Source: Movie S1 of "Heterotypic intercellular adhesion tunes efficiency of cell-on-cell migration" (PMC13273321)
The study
The authors ask how adhesion between migrating cells and the cells they move across affects migration. Their case is primordial germ cells, which are carried into the midgut pocket at gastrulation and must cross its epithelial wall to reach the gonad. They combine live imaging, genetic changes to E-cadherin and a computer model.

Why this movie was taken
It is part of the basic description of the process, in a nos-LifeAct-tdTomato embryo with no E-cadherin manipulation. The reporter labels the germ cell membrane and cortex; gut epithelial cells carry some residual label, used to estimate the gut's position. Single panel, dorsal cross-sectional view of the gut, two-photon, maximum projection of 15 planes 2 µm apart. The image appears as inverted greyscale (dark = signal). Printed clock 00:00 to 03:10 in the frames supplied, probably h:min; the text gives 5 min resolution for tracking, but this file's exact interval is unsure. Scale bar 20 µm.

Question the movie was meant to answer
Where are the germ cells relative to the gut over time, do they move singly or together, how long does any crossing take, and do gut epithelial cells divide?

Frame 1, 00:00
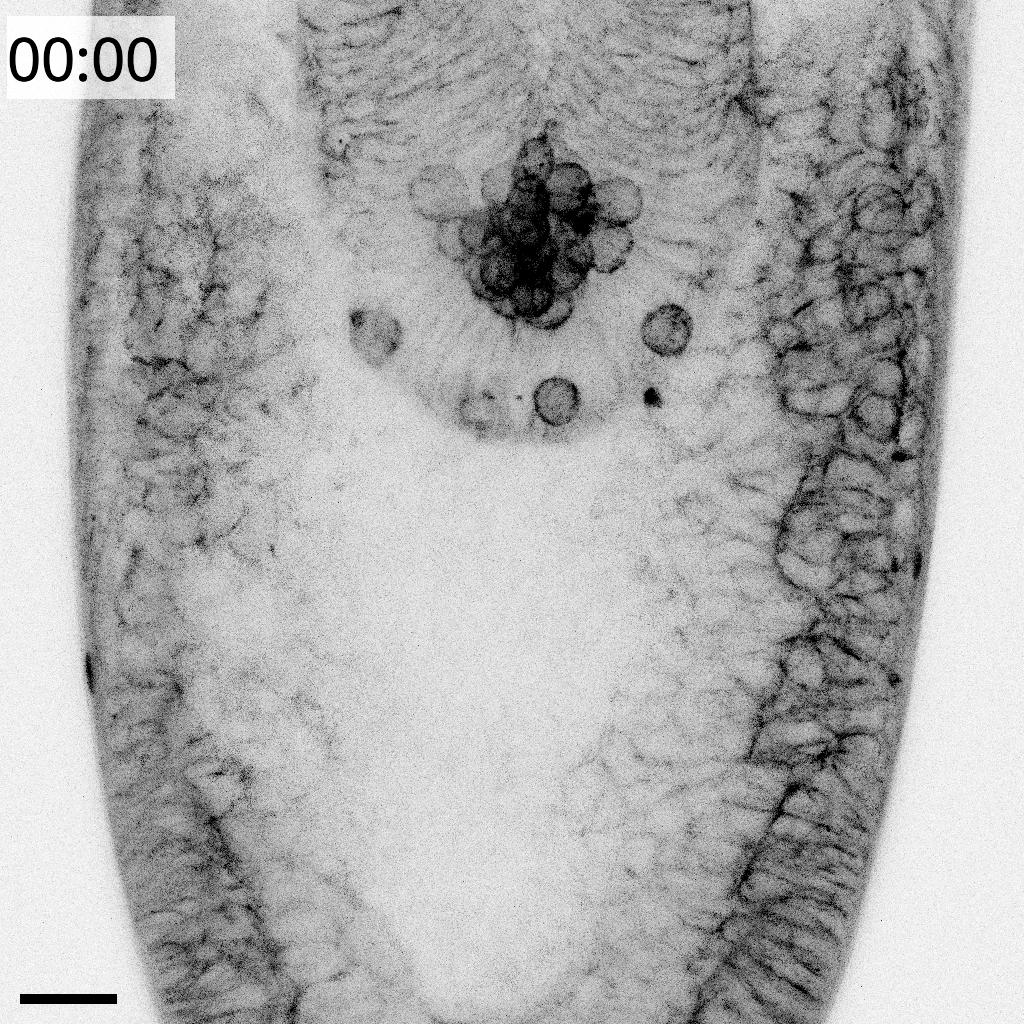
Primordial germ cells form at the posterior pole and are carried inward at gastrulation into the posterior midgut pocket, where they lie against the apical surface of its epithelium. To reach the somatic gonad they must cross that wall. Earlier work shows that the receptor Tre1 points their polarity outward, so that contractile rears pull apart contacts whose E-cadherin stays on the cell surface [PMC7479147], while the midgut dissolves its apical junctions around the time they exit [PMC9281564]. This unmanipulated embryo sets the baseline: when the cells leave, whether singly or together, and whether division of wall cells accompanies crossing.

Most germ cells are still packed in the lumen, their LifeAct-rich cortices pressed together in a compact cluster. Around them the gut wall looks intact and columnar, its residual label forming faint lines that radiate from the lumen toward the basal edge, beyond which lies the unlabelled interior, probably yolk. A few round cells about 10 µm across already sit near that basal edge, apart from the cluster. The well-labelled ones are probably germ cells that crossed early or never entered the pocket; one frame cannot show which. Paler round cells flanking the cluster could be germ cells at other depths or gut cells rounding apically for mitosis, so division remains unsettled.

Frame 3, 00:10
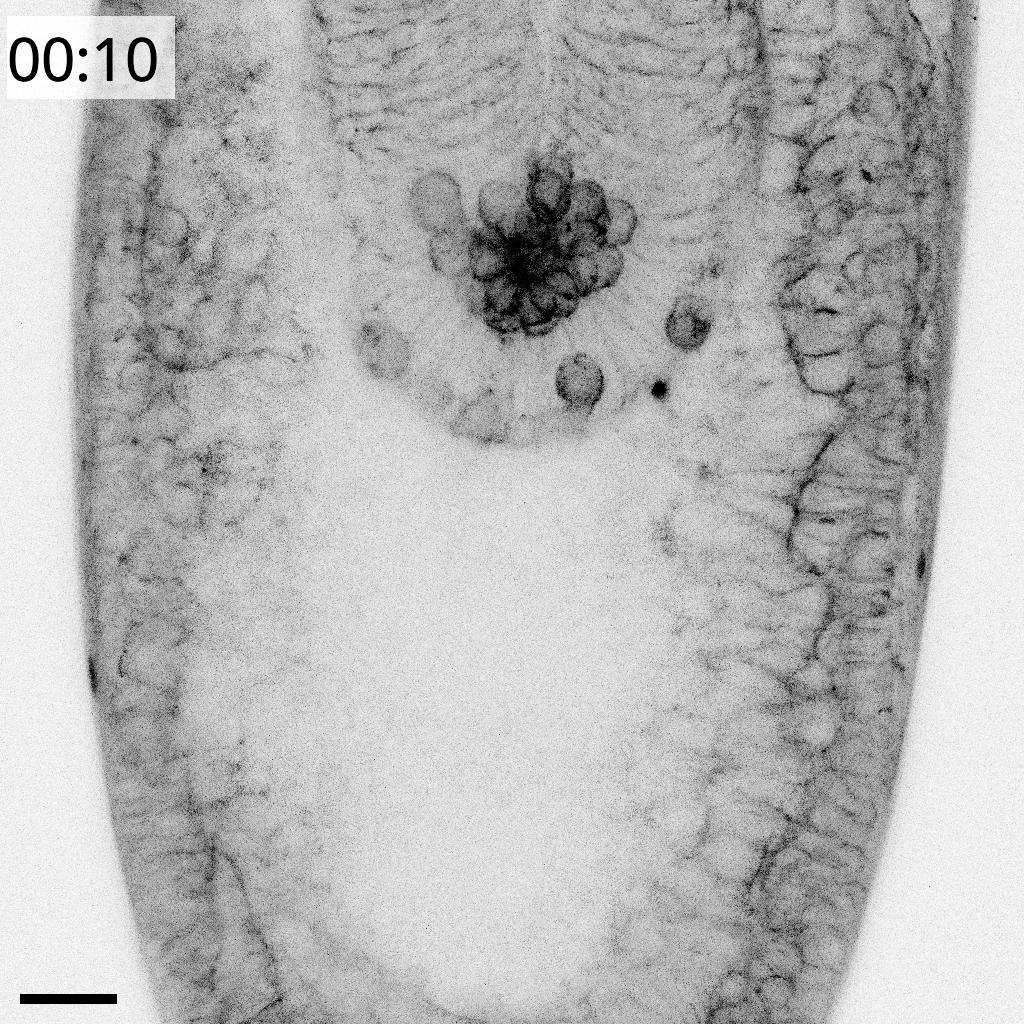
The germ cells are beginning to organise radially within their cluster, which is still whole and inside the lumen. The packed mass now reads as a rosette: cells lie like petals, with broad, paler outer ends toward the gut wall and narrow ends meeting at a dense centre. Earlier work describes this arrangement as Tre1-dependent polarisation, with fronts outward and adhesive tails together, so it probably precedes dispersal. The dense centre may be partly cell overlap in the projection.

No cluster cell has entered the wall, whose faint radial boundaries still surround it. The isolated cells are already changing shape: one elongates and then rounds up with a dense cortical patch on one side, while another gains a small projection at its basal-facing edge. They shift only about 4–7 µm, some of which may be tissue drift, so directed migration is unproven. The pale flanking cells persist without resolving into clear daughter pairs, leaving gut division unsettled.

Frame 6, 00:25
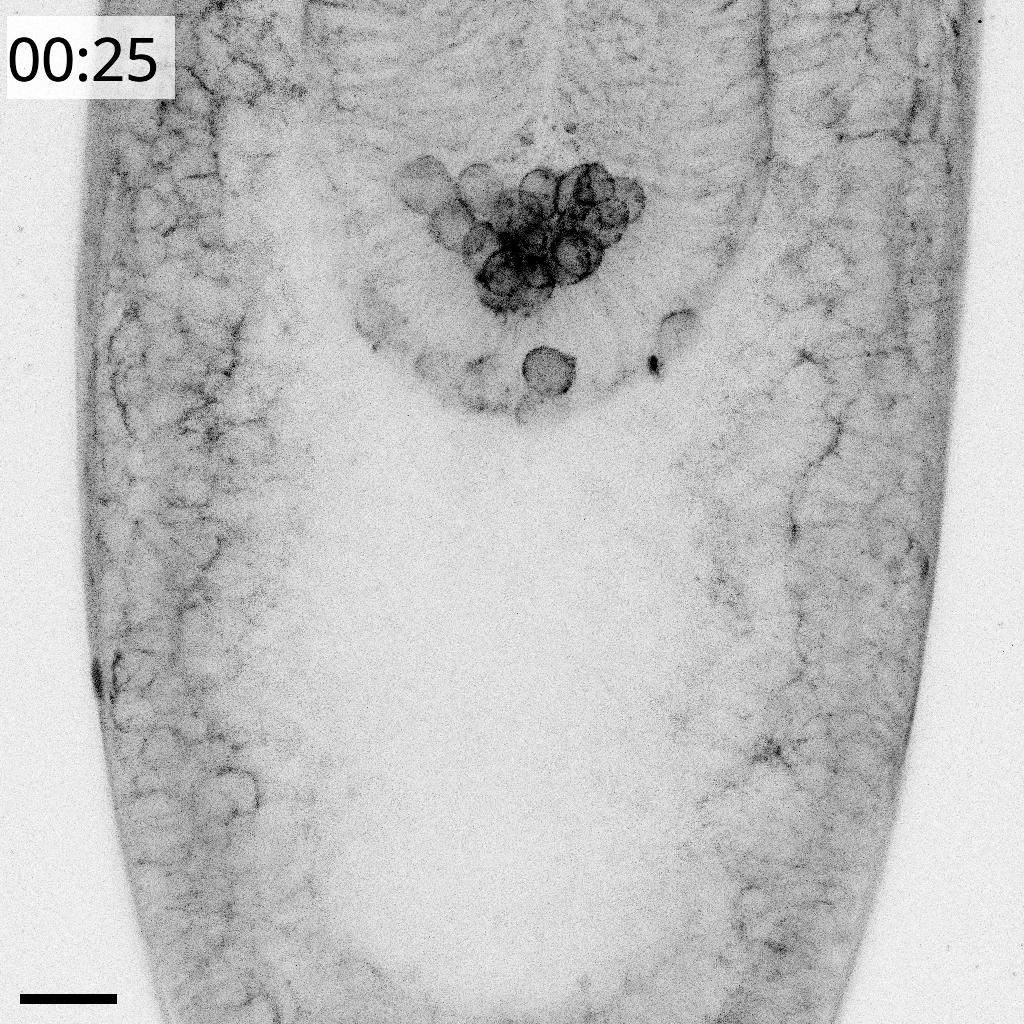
The germ cells are rearranging within the lumen but have not begun to cross. The single rosette gives way to a broader, more angular cluster: rounded outlines become easier to follow, and the dense centre splits into several patches of overlapping cortex. This may reflect loosening mutual adhesion, but cells turning or shifting in depth would look similar, so stable front–back polarity is not established. The pale flanking cells now look continuous with the cluster and share its outlines, making them more likely germ cells at another depth than dividing gut cells.

The wall still bounds the cluster, with faint radial borders and a smooth basal edge, so its barrier probably remains largely intact. That edge shifts about 5 µm toward the cluster, so tissue movement contributes to displacement. The best-labelled isolated cell elongates briefly, rounds again and moves sideways about 6 µm, staying inside the basal edge. Others fade, probably by leaving the imaged depth. No gut division is clear.

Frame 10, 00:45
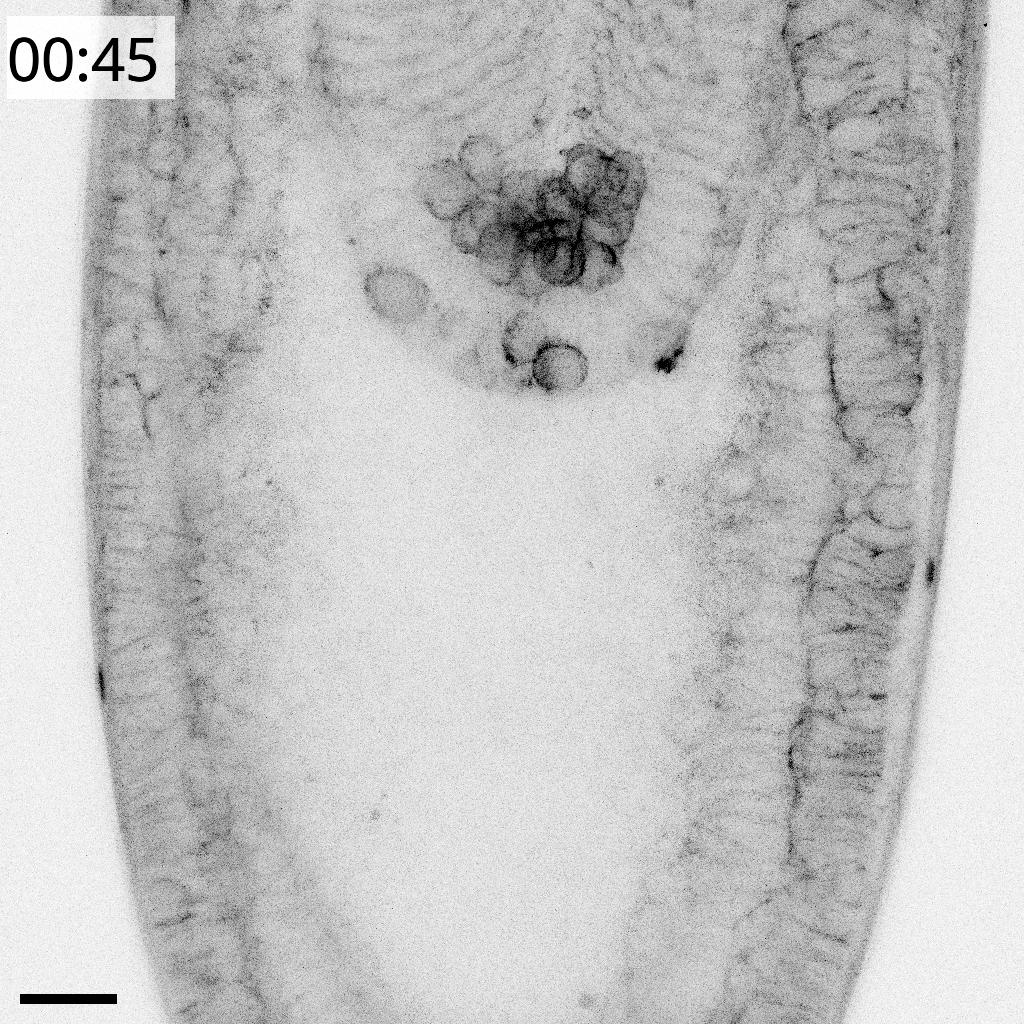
The germ cells are still turning over contacts inside the lumen, and none visibly leaves the cluster for the wall. The central cortical patches reshuffle at each time point, with round cells stacking in the middle at 00:40 and a new dense patch by 00:45. These contacts look labile rather than locked into a stable rosette, though depth overlap contributes. Faint radial borders persist around the cluster, so the wall probably still confines it.

The isolated cells are more active. A second cell, already faint at 00:25, appears at the basal edge beside the best-labelled one. The two stay touching while changing position and cortical label; a neighbour entering the imaged depth is likelier than division. On one flank another lies against a compact, densely labelled patch at the basal edge. That patch was already there at 00:00, clear of any visible cell, so it is not simply a protrusion or rear made by this cell; by 00:45 label also spreads along the cell edge beside it, perhaps a local actin response to contact. The wall edge shifts about 5 µm more toward the cluster, again confounding displacement. A rounded cell in the outer epithelium may be mitotic, but no gut division is clear.

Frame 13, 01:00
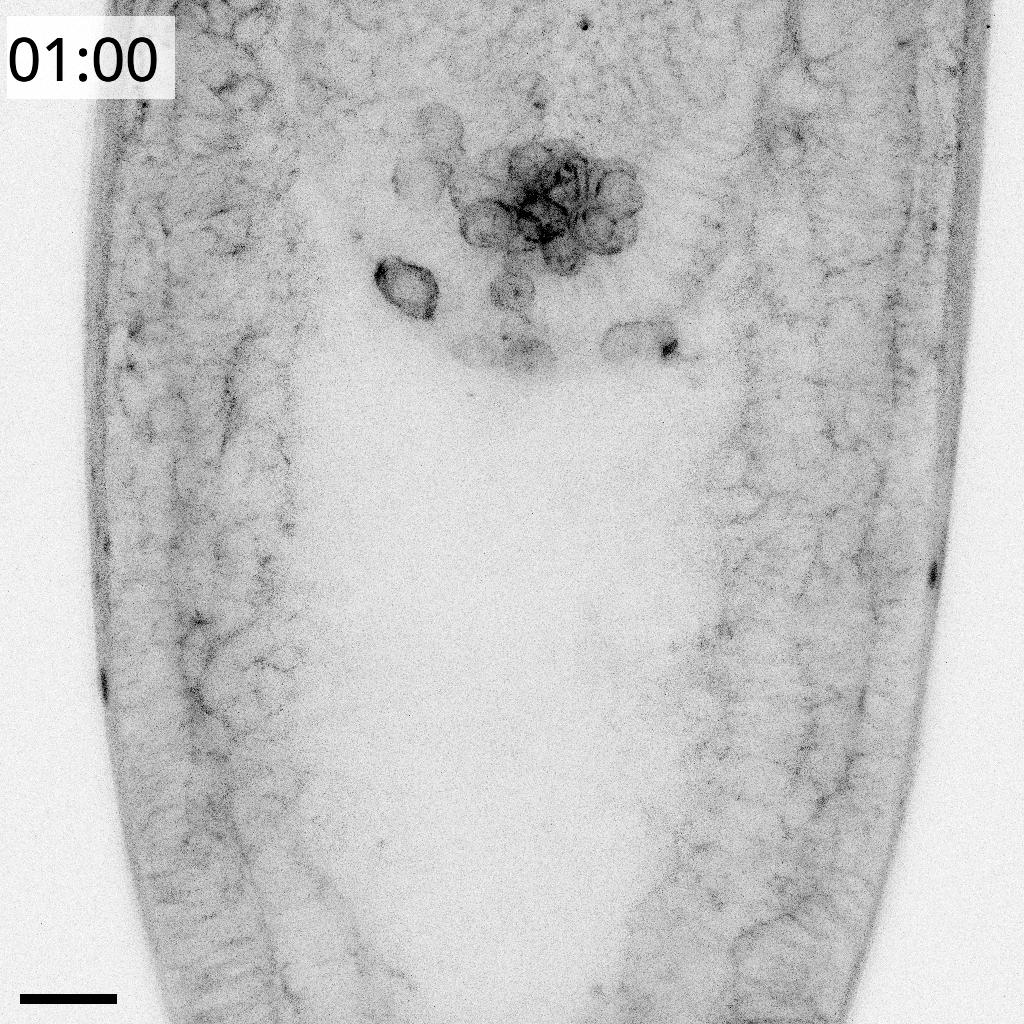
At least two germ cells are now behaving as individuals, while most remain in the luminal cluster. On one flank, two paler cells move outward about 6–8 µm; one keeps a narrow link to the cluster, as if adhesion is yielding to motility. This is the first convincing loosening, but their entry into the wall is not resolved.

The isolated cells do not share one direction. The touching pair separates: one cell shifts about 10 µm toward the cluster, beyond the roughly 4 µm inward movement of the basal edge, while its partner stays near that edge and fades. The lateral cell on the loosening flank rounds up, then elongates with dense cortex at both ends, perhaps a front and a contracting rear. On the opposite flank, the cell beside the long-standing dense patch lengthens toward the midline while the patch stays at its outer end, so the body moves relative to the patch; it may be a contact or a rear, but it is not leading.

Radial borders beyond the cluster become irregular and mesh-like. The wall may be reorganising, but similar changes in outer tissues make a shift in imaged depth equally plausible. No gut division is clear.

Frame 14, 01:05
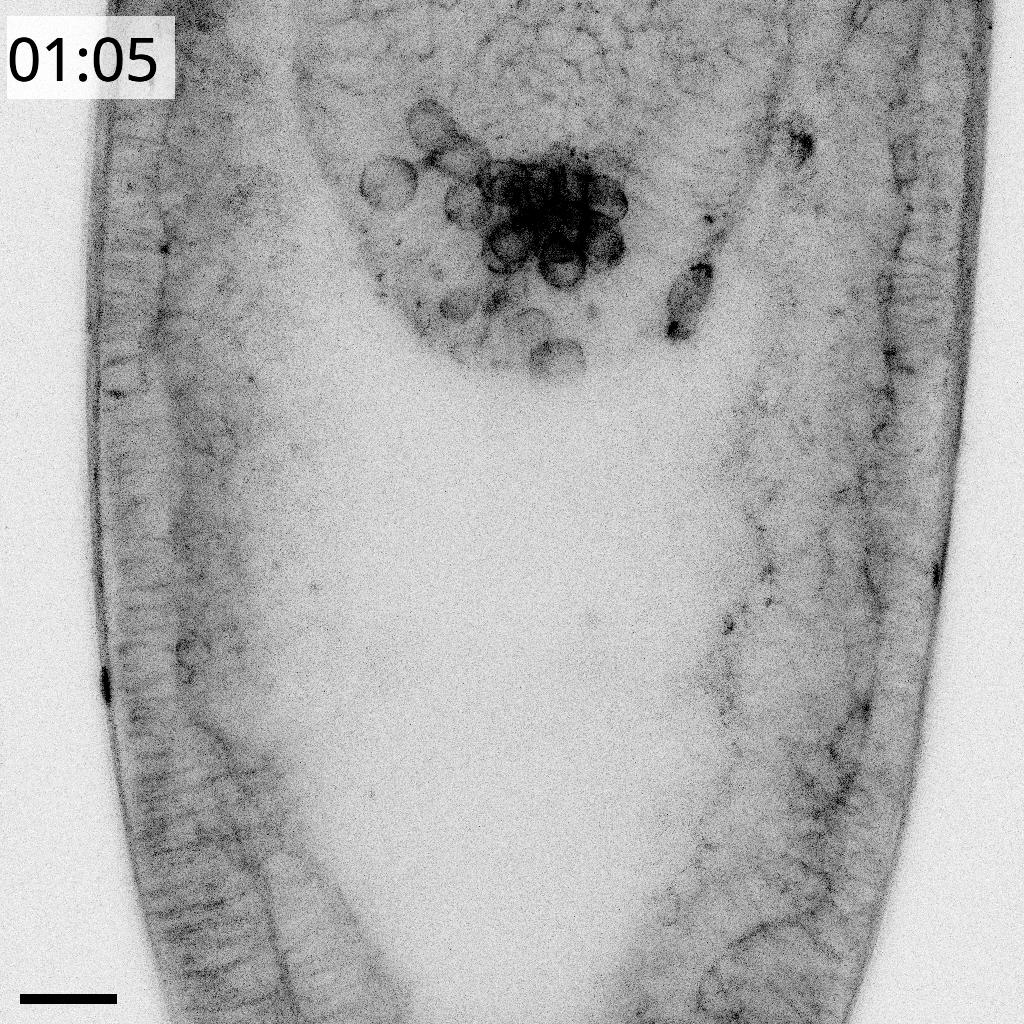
The germ cells look more spread out along one side of the cluster, but the recording itself changes here: brightness and noise step up, the outer epithelium regains columnar borders and the gut's basal outline sharpens, so the imaged depth may also differ. The denser core therefore need not mean renewed compaction. On the side of the gut away from the yolk, however, the wall keeps the mesh-like outlines seen at 01:00 and does not return to neat radial columns. Depth alone explains that less well than before, and gradual reorganisation of the wall, or its roof coming into view, becomes more plausible.

The strongest continuity is on the loosening flank: one pale cell now sits as a separate round cell about 6 µm farther out, within the wall's territory and near its basal edge. Its neighbours still form a short chain back to the cluster, so release looks piecemeal, though crossing is not proven.

The diamond-shaped isolated cell is no longer visible. On the opposite flank, an elongated cell with dense cortex at both ends may be the capped cell reoriented, or another brought into depth. A labelled cell beyond the gut outline may already be outside, but its route was not seen. No gut division is clear.

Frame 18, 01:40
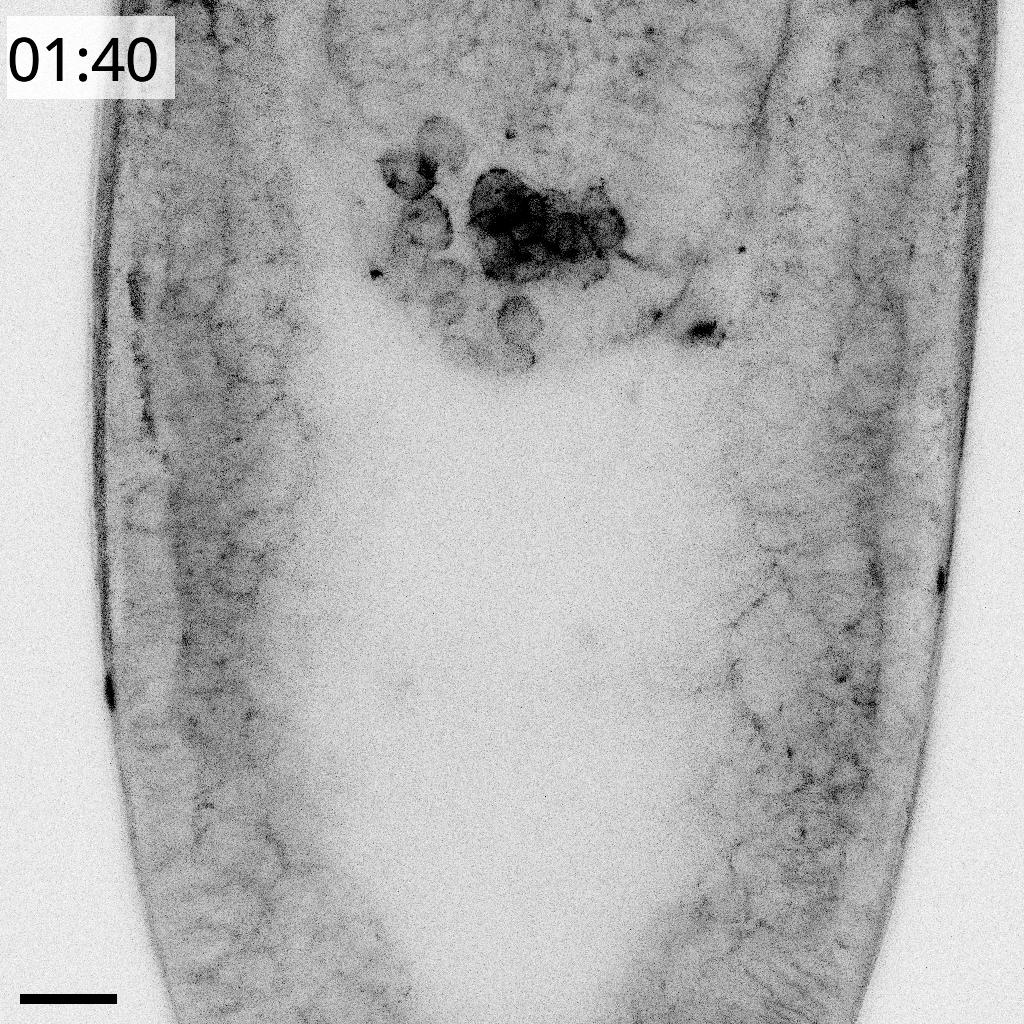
The germ cell cluster is now breaking up piecemeal, with cells peeling off both flanks while a dense core stays in the lumen. On the flank with the elongated isolated cell, one germ cell bulges from the cluster at 01:10 and lies about 6 µm farther out at 01:20, trailing a thin strand to the cluster, probably its last adhesive tail. It already abuts a cell with a dense LifeAct patch at the basal edge. At 01:30 a second germ cell follows, joined to the cluster at a compact LifeAct-rich point, as expected if its rear contracts against the contact it must break. This looks like serial movement along a shared route, though the 10-min gaps leave identities uncertain. By 01:40 only strands, one about 10 µm long from the cluster, and one dense patch remain there; the cells may have crossed or left the imaged depth.

On the other flank, cells still touching the cluster at 01:30 form a small group with a clear gap by 01:40, so release need not be strictly single-cell. Radial borders persist beside the cluster, suggesting the wall remains at least partly epithelial as dispersal starts. No gut division is clear.

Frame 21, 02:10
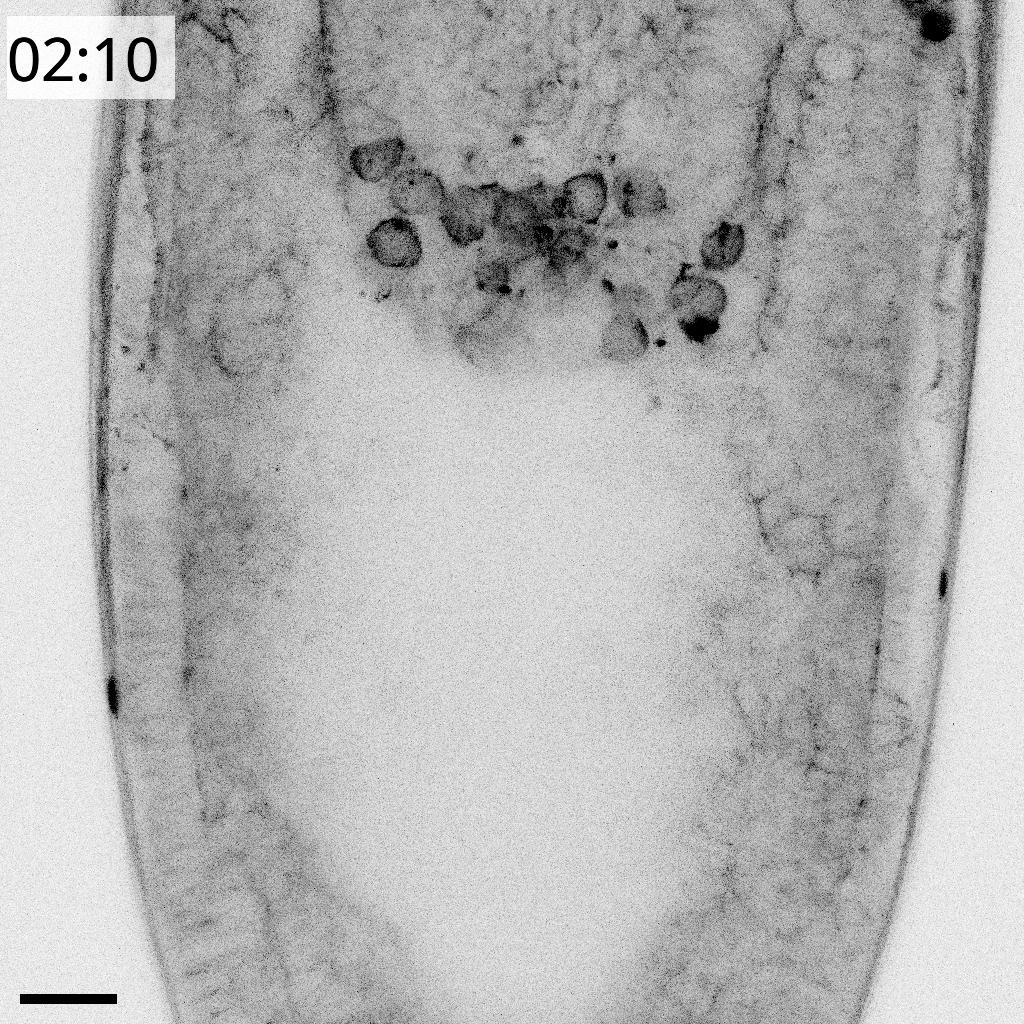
The germ cells have moved from piecemeal release to general dispersal, mostly as individuals. Between 01:40 and 01:50 the dense core loosens into distinct round cells. By 02:00 several fan out on the elongated cell's flank, with unlabelled gaps between them that gut cells probably occupy. The central cluster and its flank group, about 50 µm across at 01:40, have opened around a small, paler remnant, while the span including outlying cells rises only from about 70 to 80 µm. Cells are thus mainly separating within territory already bounded by the outermost ones. Motile cells pulling on their contacts could produce this without losing adhesion molecules: earlier work found E-cadherin retained at the surface during dispersal [PMC7479147]. Cells also enter and leave the imaged depth.

The dense patch on that flank stays within about 7 µm of its place and now caps a round cell, so the disappearance at 01:40 was probably partly a depth effect rather than completed crossing. A patch has lain near this site since the start, so the cap may mark contact with it rather than this cell's front or rear.

Radial borders around the cells are now hard to trace, consistent with a loosening wall. The outermost cells may be outside, but no complete crossing can be timed. Rounded cells appear in lateral tissue; no gut division is clear.

